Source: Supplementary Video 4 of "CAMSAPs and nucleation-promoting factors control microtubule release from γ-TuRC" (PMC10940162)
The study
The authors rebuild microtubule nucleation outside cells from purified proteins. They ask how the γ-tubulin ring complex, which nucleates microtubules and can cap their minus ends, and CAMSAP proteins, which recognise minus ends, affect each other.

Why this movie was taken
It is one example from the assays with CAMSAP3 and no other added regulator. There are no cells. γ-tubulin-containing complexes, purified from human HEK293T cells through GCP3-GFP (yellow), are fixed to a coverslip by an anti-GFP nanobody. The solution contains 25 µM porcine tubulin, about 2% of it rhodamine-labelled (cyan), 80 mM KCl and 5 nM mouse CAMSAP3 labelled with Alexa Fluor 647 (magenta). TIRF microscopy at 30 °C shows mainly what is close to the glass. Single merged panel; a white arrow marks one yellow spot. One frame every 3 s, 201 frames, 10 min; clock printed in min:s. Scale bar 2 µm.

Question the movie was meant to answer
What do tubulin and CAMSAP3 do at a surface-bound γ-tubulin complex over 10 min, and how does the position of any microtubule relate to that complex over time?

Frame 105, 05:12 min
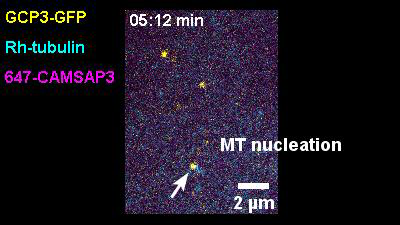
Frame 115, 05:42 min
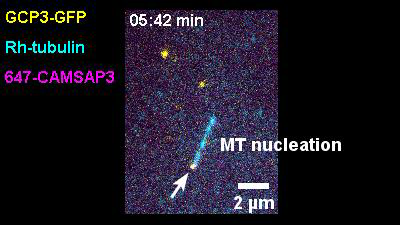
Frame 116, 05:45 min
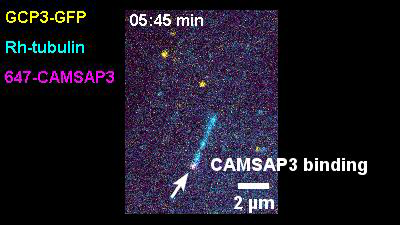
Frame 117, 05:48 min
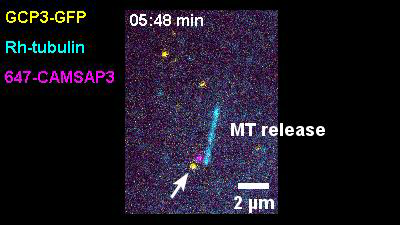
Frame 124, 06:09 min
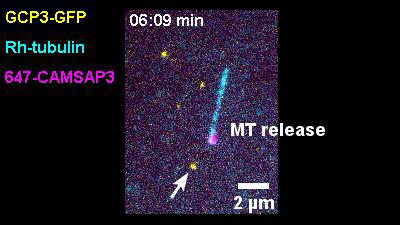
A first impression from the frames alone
CAMSAP3 shares the minus end with the anchored ring for about 9-12 s, then the microtubule leaves. From 05:36 to 05:45 a compact CAMSAP3 signal sits where the filament meets GCP3-GFP, with no visible gap. At 05:48 the filament has shifted as a whole and GCP3-GFP stays behind. Shrinkage of the minus end cannot explain the gap, because filament length is preserved. Inference: the ring leaves part of the minus end accessible, and CAMSAP3 binding there weakens the ring-lattice contact. The alternative is that the contact was already loosening and CAMSAP3 only reports newly exposed lattice. The authors label binding and release, but the co-occupied interval starts before their binding label.

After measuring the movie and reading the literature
Minus-end protein joins the ring, then microtubule leaves
In the one event filmed here, a protein that recognises microtubule minus ends appears where a new microtubule is still held by its nucleating ring, shares that spot for about 9 to 21 seconds, and the microtubule then drifts off with it; the source paper already shows and interprets this same event.

What could not be tested comes first. One event cannot show cause, and no movie without CAMSAP3 in the same buffer, dose series or binding-dead mutant was available to me. What follows is an observation, plus causal support borrowed from the paper's counts.

A γ-tubulin ring complex starts a microtubule and normally keeps hold of its minus end. CAMSAP3 recognises minus ends. In the single event here (1 of 1) CAMSAP3 appears while the ring still holds the microtubule, as far as light microscopy can tell. CAMSAP3 at the complex averaged 8 units (SD 5) before nucleation, stayed low just after it, rose from about 05:30, and held at 48-55 units from 05:39 to 05:45. The six-frame mean was 42, against at most 16 in any earlier window. Saturated pixels do not cause it, and two equally bright GFP spots stayed low. The first rise is weak: frame 112 is under 3 SD and a lone earlier frame reached 4. At 05:48 the base was 13 pixels (about 0.85 µm) away, filament length was preserved, and GFP stayed behind without CAMSAP3. The shared interval is therefore 9-15 s strictly and up to 21 s. CAMSAP3 on the freed end doubled in the release frame and nearly tripled within three.

Other movies repeat the shared state in 3 of 3 testable cases but not the speed (0 of 3): about 60-80 s in Video 3, about 84 s to lengthening in Video 7, and over eight minutes without release in Video 5. Co-occupancy is not enough for release.

The causal reading is partly supported. Release is very rare without CAMSAP3 (136 complexes) and 15% with it (269), and CAMSAP1 binds such ends but seldom frees them. Against it, about 60% of bound ends did not release within 10 min. For this event, a contact already loosening, with CAMSAP3 arriving late, remains possible; so does a mixed account in which an imperfect cap admits CAMSAP3, which then finishes release.

None of this is new. The movie is Fig. 3f,g, whose insets show CAMSAP3 at 05:39, before the movie's own label. The legend says 'very rapid release'. The Discussion and Fig. 8f propose that unanchored protofilaments admit CAMSAP, which then drives off the ring. An independent structure shows an imperfectly matched ring with CAMSAP2 on capped ends.

What remains is one number: this interval is shorter than the published 50-350 s, though that range times onset of minus-end growth, and this was chosen as a fast example. Times from binding to detachment over many complexes, with and without growth, would show whether a fast route exists.

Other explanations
1. Contact already loosening, CAMSAP3 only reports exposed lattice. For: short interval; CAMSAP3 weak before release and two- to threefold stronger after; the microtubule swung just after nucleation (frames 106-108), so it is mobile and could be pulled off thermally. Against as a general account: release is very rare without CAMSAP3, a bound end stayed over 8 min, CAMSAP1 binds with little release. For this one event being mainly spontaneous or mechanical: 0.2-0.25. A mixed form, a loose end that CAMSAP3 then finishes freeing, is not excluded.
2. Minus-end shrinkage: length preserved; under 0.02.
3. Bleed-through or clipping: neighbouring GFP spots stay low and unclipped pixels agree, and Fig. 3f single-channel insets agree. Could affect frame 111 alone; for frames 113-116 about 0.02.
4. CAMSAP3 binds the ring, not the microtubule: it leaves with the microtubule and the ring returns to baseline; under 0.05.

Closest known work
Nearest: PMC10940162 (opened): same event and same interpretation. What is left is only a number, 9-21 s for this event, below the published 50-350 s for a related but different interval, and a CAMSAP3 rise at separation.
PMC11099078 (opened, searched passages): cryo-EM of native γ-TuRC-capped microtubules; partly closed ring, misaligned protofilaments, CAMSAP2 binds the capped end. Same: co-occupancy on an imperfect cap. Differs: CAMSAP2, frog extract, purified ends, no release seen in passages read.
PMC10450741 (opened, searched passages): KIF2A, especially with spastin, releases microtubules from surface γTuRC; no release seen without KIF2A. Differs in protein and in minus-end shrinkage.
PMC9930161 (opened, searched passages): γ-TuRC stays on a nucleated microtubule for tens of minutes without CAMSAP.

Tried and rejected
First spot position (x195) lay at the search-box edge; moved to x193, same result. First two 'control spots' had almost no GFP and tested only background; replaced by true GFP spots (54,164) and (84,202). A whole-field z-map and an early brightest-pixel search found printed labels; not used. First Video 7 aperture hit a neighbouring spot and showed no CAMSAP3; repeated at (177,151). Automatic filament fit fails after frame 136 and is clipped by its box around frames 125-132; unused there. The GFP dip to 63.6 in frame 116 (baseline 125, SD 22) was not interpreted, since clipped red pixels bias it. The fifth movie slot was left unused: no listed movie is the same buffer without CAMSAP.

